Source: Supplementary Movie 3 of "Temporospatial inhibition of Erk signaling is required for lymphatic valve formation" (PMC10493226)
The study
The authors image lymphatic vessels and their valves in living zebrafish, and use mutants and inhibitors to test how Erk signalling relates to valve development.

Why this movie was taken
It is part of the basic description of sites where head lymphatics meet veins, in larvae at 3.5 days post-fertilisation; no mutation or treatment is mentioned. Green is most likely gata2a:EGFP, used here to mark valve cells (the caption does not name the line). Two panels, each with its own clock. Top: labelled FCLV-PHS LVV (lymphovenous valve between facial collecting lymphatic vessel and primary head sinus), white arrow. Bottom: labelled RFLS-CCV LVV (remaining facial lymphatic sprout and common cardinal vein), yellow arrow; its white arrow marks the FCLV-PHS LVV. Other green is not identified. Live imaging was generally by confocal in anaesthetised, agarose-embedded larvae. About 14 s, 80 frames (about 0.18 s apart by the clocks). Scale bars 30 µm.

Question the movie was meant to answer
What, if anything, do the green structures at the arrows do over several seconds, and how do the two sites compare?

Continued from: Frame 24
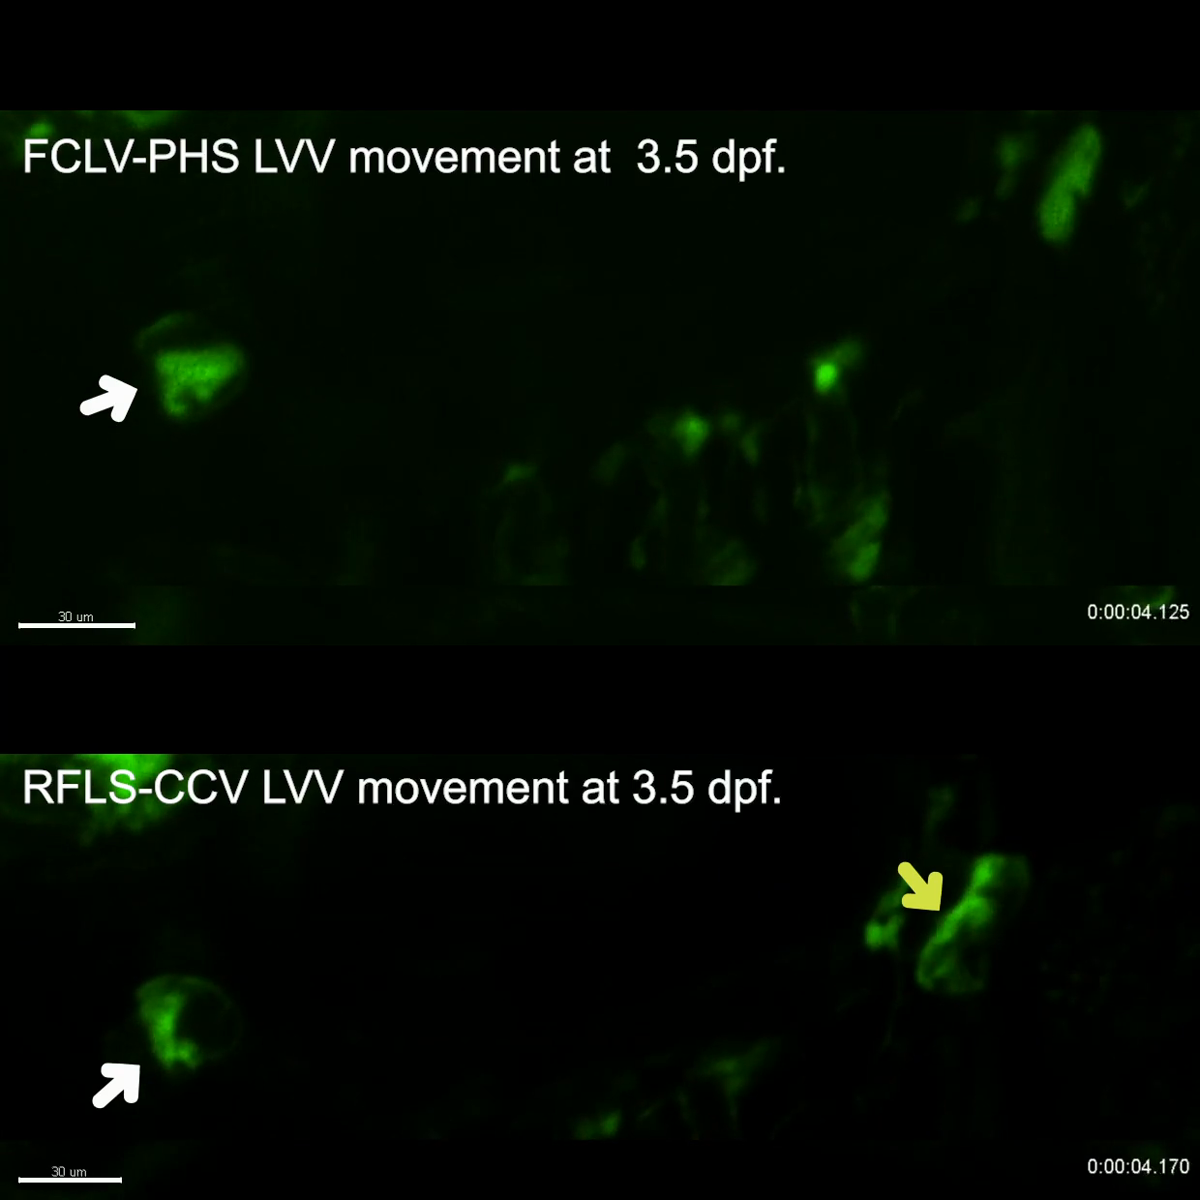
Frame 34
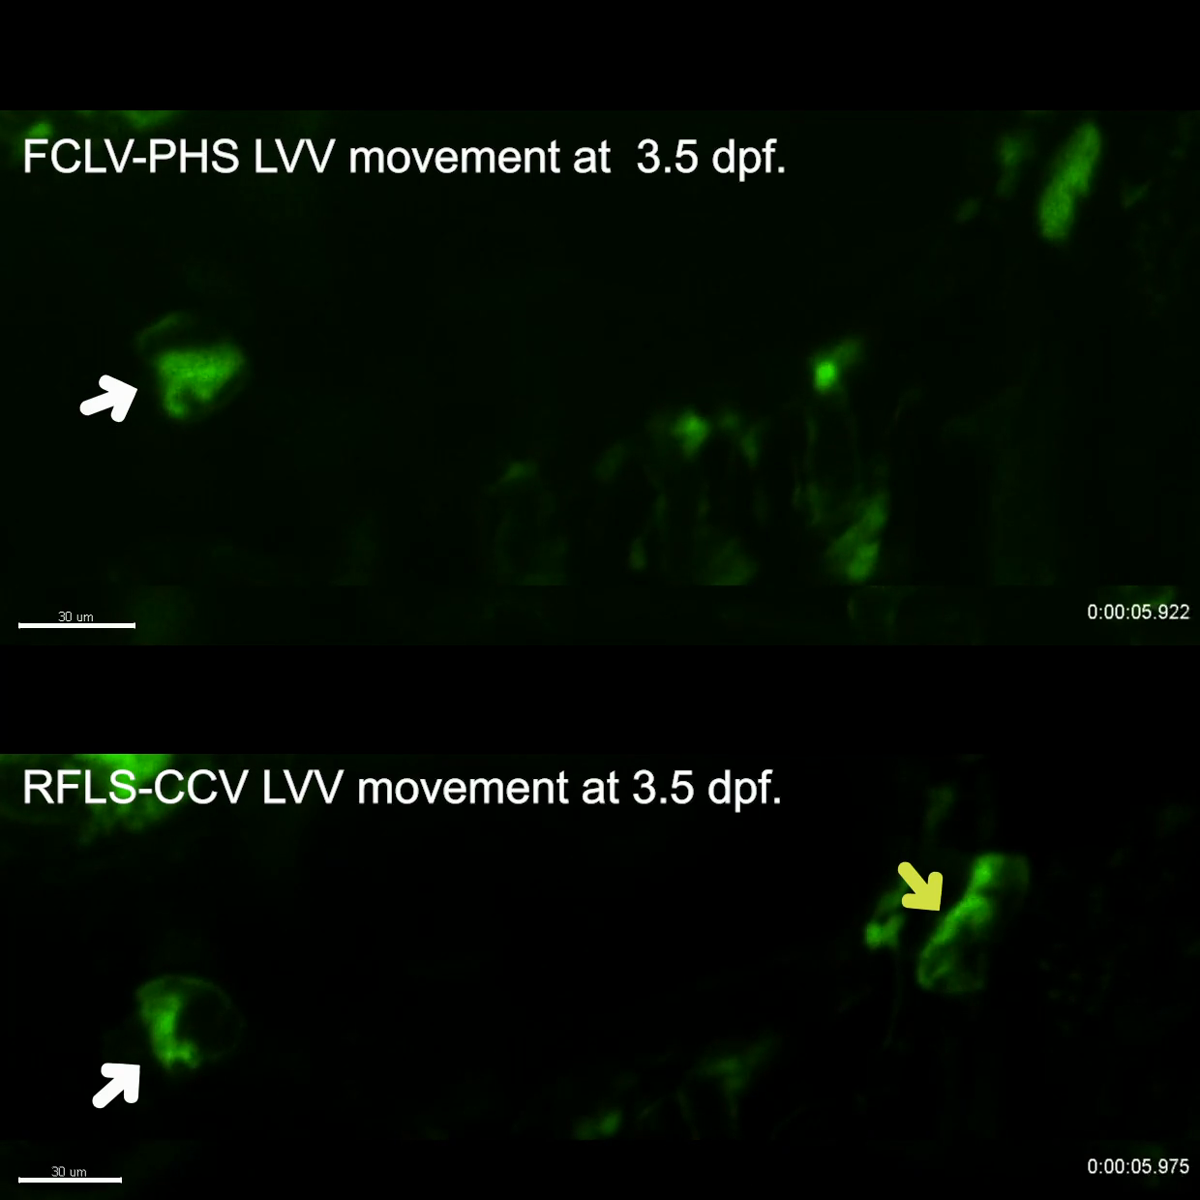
The two outlets behave differently again. The FCLV-PHS valve cells stay packed together in every sample, with no return of the long cleft seen at 2.33 s. Their lower edge keeps its notch, so a folded or overlapping leaflet still fits, but two more seconds without a cleft confirm that the separated state is rarely caught. More distant labelled cells are displaced by up to 3.5 µm at 4.70 s and are back by 4.84 s, again probably tissue rocked by the heart, and the valve does not part.

The RFLS-CCV inner band reaches into the interior at 4.74, 5.11 and 5.47 s, and it lies against the oblique edge at 4.89, 5.25, 5.62 and 5.98 s. The outer wall moves by only about 1 µm. This repeated return to the same two positions suits an elastic, anchored leaflet driven back and forth. The cycle of about 0.37 s accounts for these samples as well as the earlier ones, so the rhythm looks steady at about 2.7 per second, as a heartbeat would be. Flow is still not shown.

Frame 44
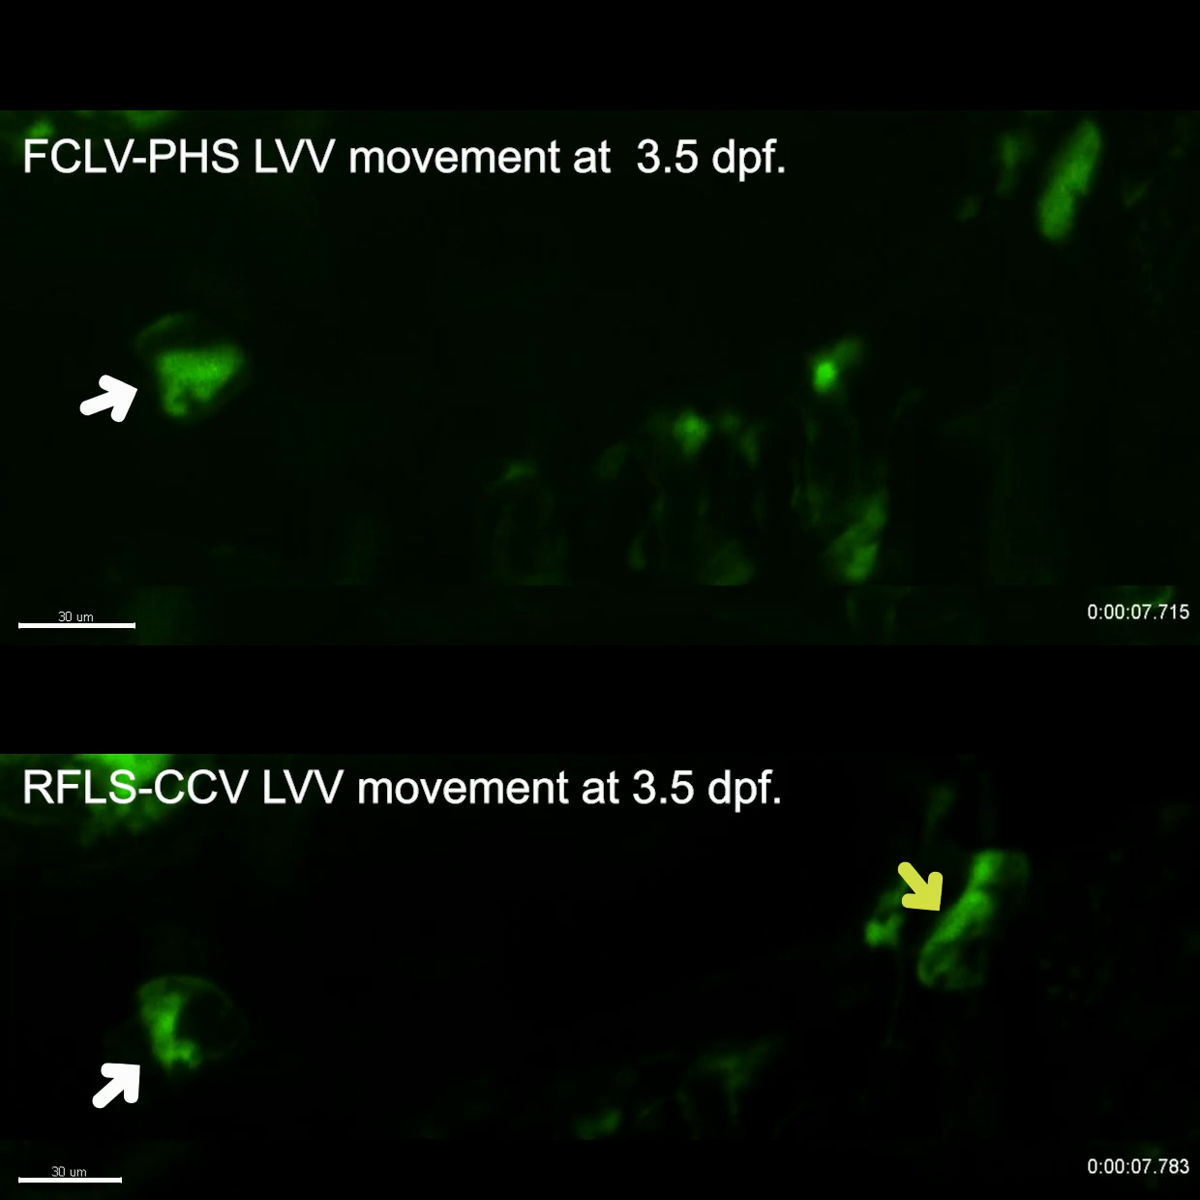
The upper FCLV-PHS valve cells part and come back together again. A dark cleft separates the two bands at 6.28 s, and they are packed into the notched wedge again by 6.50 s, staying so through 7.72 s. The upper band bows outward by roughly 2–3 µm while the faint rim beside it moves less than 0.3 µm and more distant labelled cells barely shift, so bulk tissue rocking is now a poor explanation. Local leaflet bending under a brief pressure difference fits better, although a leaflet tilting through focus remains possible. The clear clefts at 0.38, 2.33 and 6.28 s are separated by about 2 and 4 s, far longer than one beat.

The RFLS-CCV inner band lies against the oblique edge at 6.34 s, stands out at 6.56 s and keeps alternating, but its returns look less complete until by 7.78 s it is out on two successive samples. The steady cycle of about 0.37 s explains this, since the samples are sliding onto the longer, outward part of the stroke. The valve is also carried 2–3 µm at 6.70 and 7.64 s without changing its outline. The lower FCLV-PHS valve is unchanged. Both outlets therefore contain movable valve tissue, but lymph passage is still unseen.

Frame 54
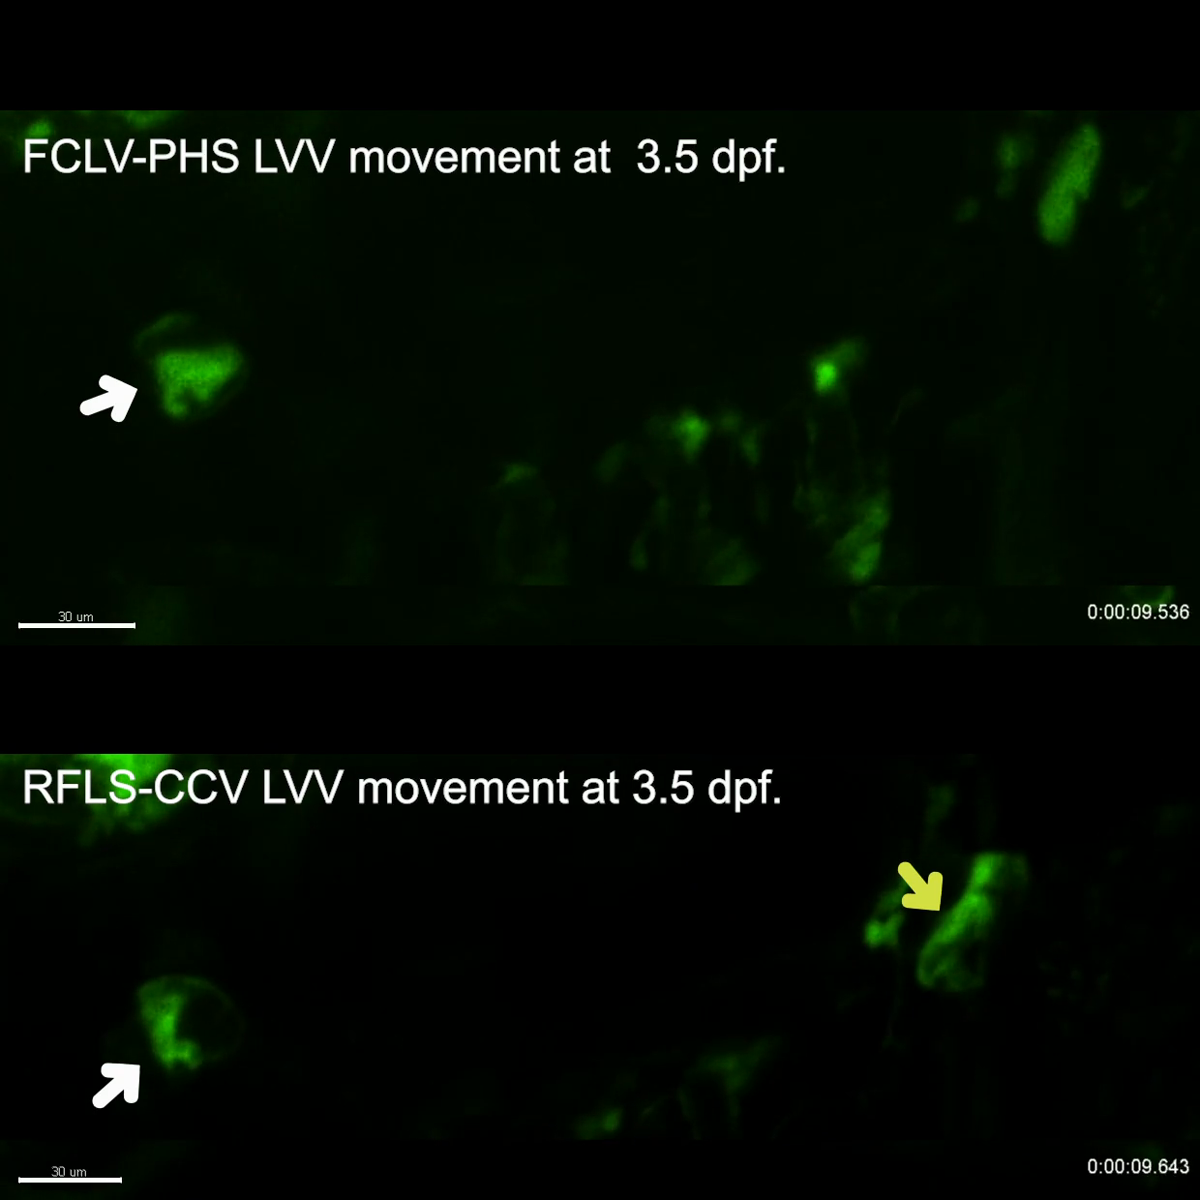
The FCLV-PHS valve cells make another brief separation. They are packed into the notched wedge through 8.81 s, show a dark cleft between two bands at 9.03 s, and are packed again at 9.18 s and 9.54 s. The faint rim beside the valve keeps its place within about 0.2 µm as the cleft appears, which again favours local leaflet bending. More distant labelled cells move by 2–3 µm just before and just after, so heart-driven tissue motion or focus may contribute to those steps. The separations now seen are unevenly spaced, about 2, 4 and 2.7 s apart, so either the bands part only on some beats or brief separations are falling between samples.

At the RFLS-CCV outlet, the inner band stands out in the interior in every sample from 7.78 to 9.14 s, comes closest to the oblique edge at 9.28 s and is mostly out again by 9.64 s. This need not mean the flap has stopped: with a cycle of about 0.37 s, both samples of each stroke can fall on its outward part. The outer wall moves by 1 µm or less and the lower FCLV-PHS valve remains unchanged. Repeated recovery at both outlets suits elastic leaflets, but the movie still cannot show whether lymph passes.

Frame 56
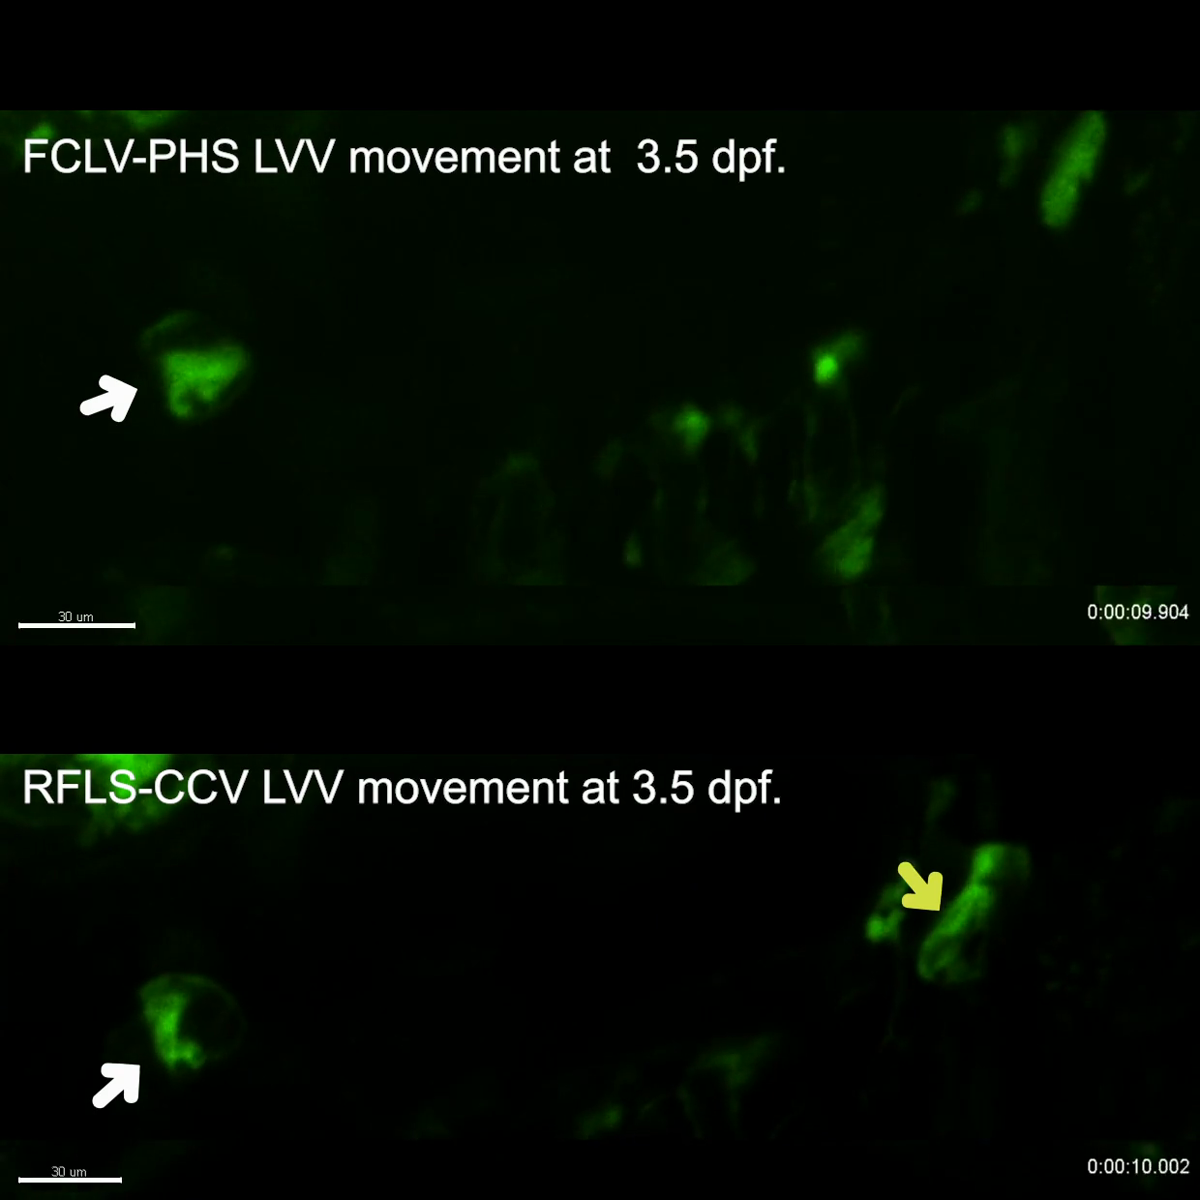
The FCLV-PHS valve cells stay packed together while the tissue around them moves, the converse of the 9.03 s separation. Between 9.75 and 9.90 s the elongated labelled cell, over 200 µm away, shifts about 4 µm and other labelled cells 2–3 µm, yet the valve moves only about 1.5 µm, keeps its notched wedge and opens no cleft. Tissue displacement, probably from the heartbeat, is therefore not sufficient to produce the cleft, which strengthens the case for local leaflet bending, though brief separations could still fall between samples.

At the RFLS-CCV outlet, the inner band stands out in the interior at both 9.86 and 10.00 s. Meanwhile the valve is carried about 2.5 µm and the neighbouring patch about 1 µm, so the tissue that holds the valve also moves, while the band keeps its bowed form. This is expected if both samples fall on the long outward part of the stroke. The lower FCLV-PHS valve shifts about 0.5 µm without changing form.

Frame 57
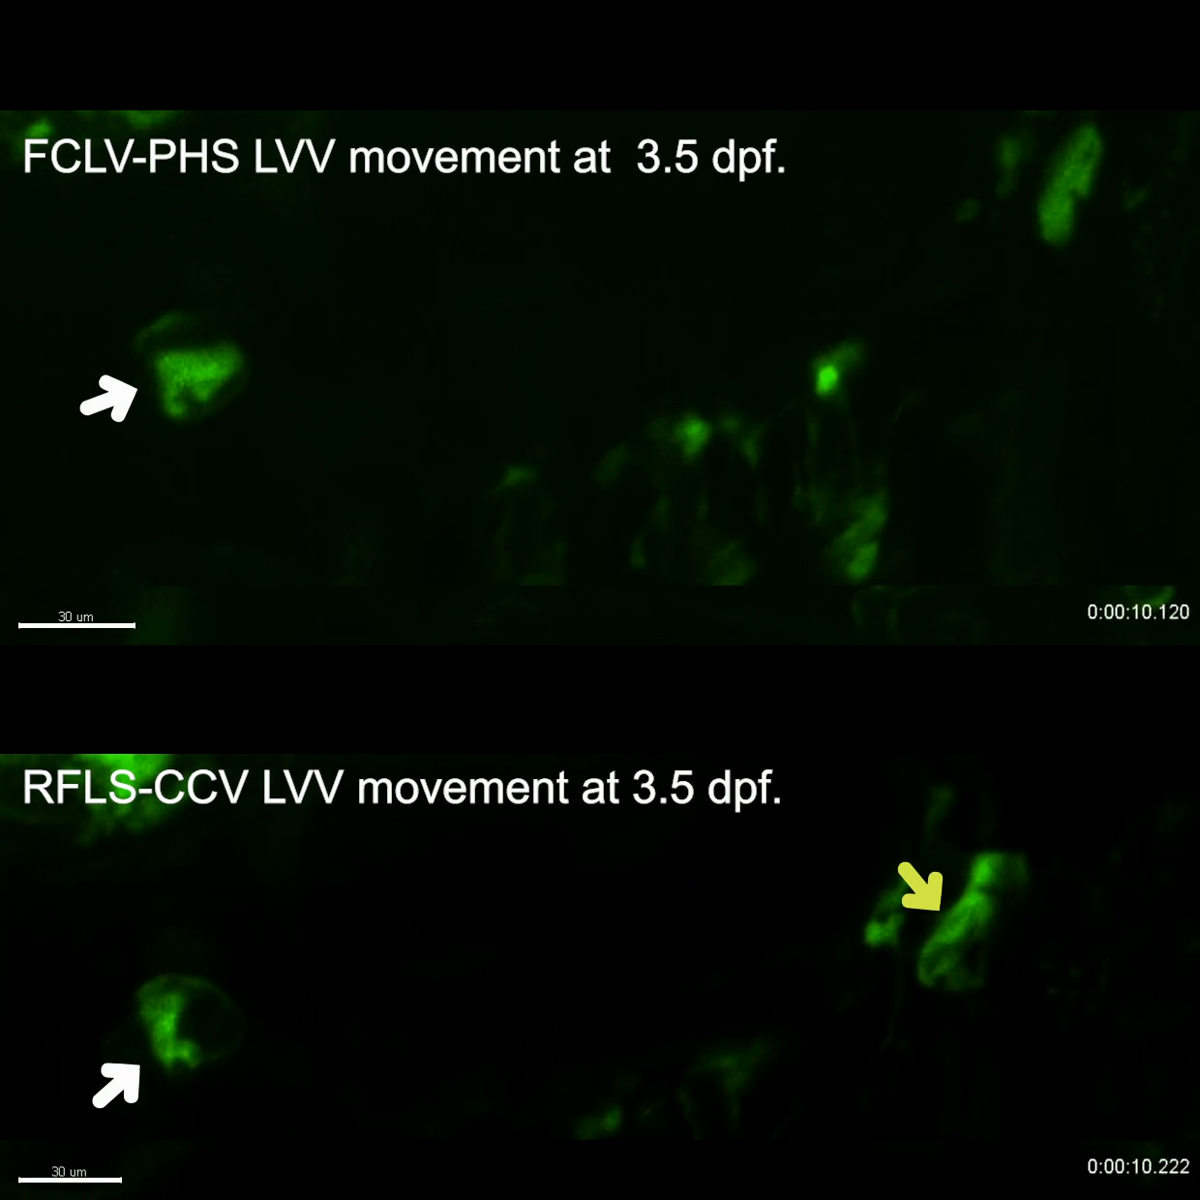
Over this fifth of a second the tissue moves more than the valves do. The elongated labelled cell far from the upper FCLV-PHS valve swings back by about 3.5 µm and the labelled cells between them by roughly 2–3 µm, while the valve cells shift only about 1.5 µm and stay in the closely packed, notched wedge with no cleft. The return is as quick as the displacement just before it, and neither parts the bands, again suggesting that rocking probably caused by the heartbeat does not by itself open the cleft. Some of the intervening cells also change brightness and outline, so the tissue is probably moving through focus as well as sideways.

The RFLS-CCV valve cells are carried back by about 2.5 µm and the patch beside them by about 1 µm, while the inner band remains bowed into the interior. Transport and bending are therefore separable: the whole valve moves here without a leaflet stroke. The lower FCLV-PHS valve keeps its form.

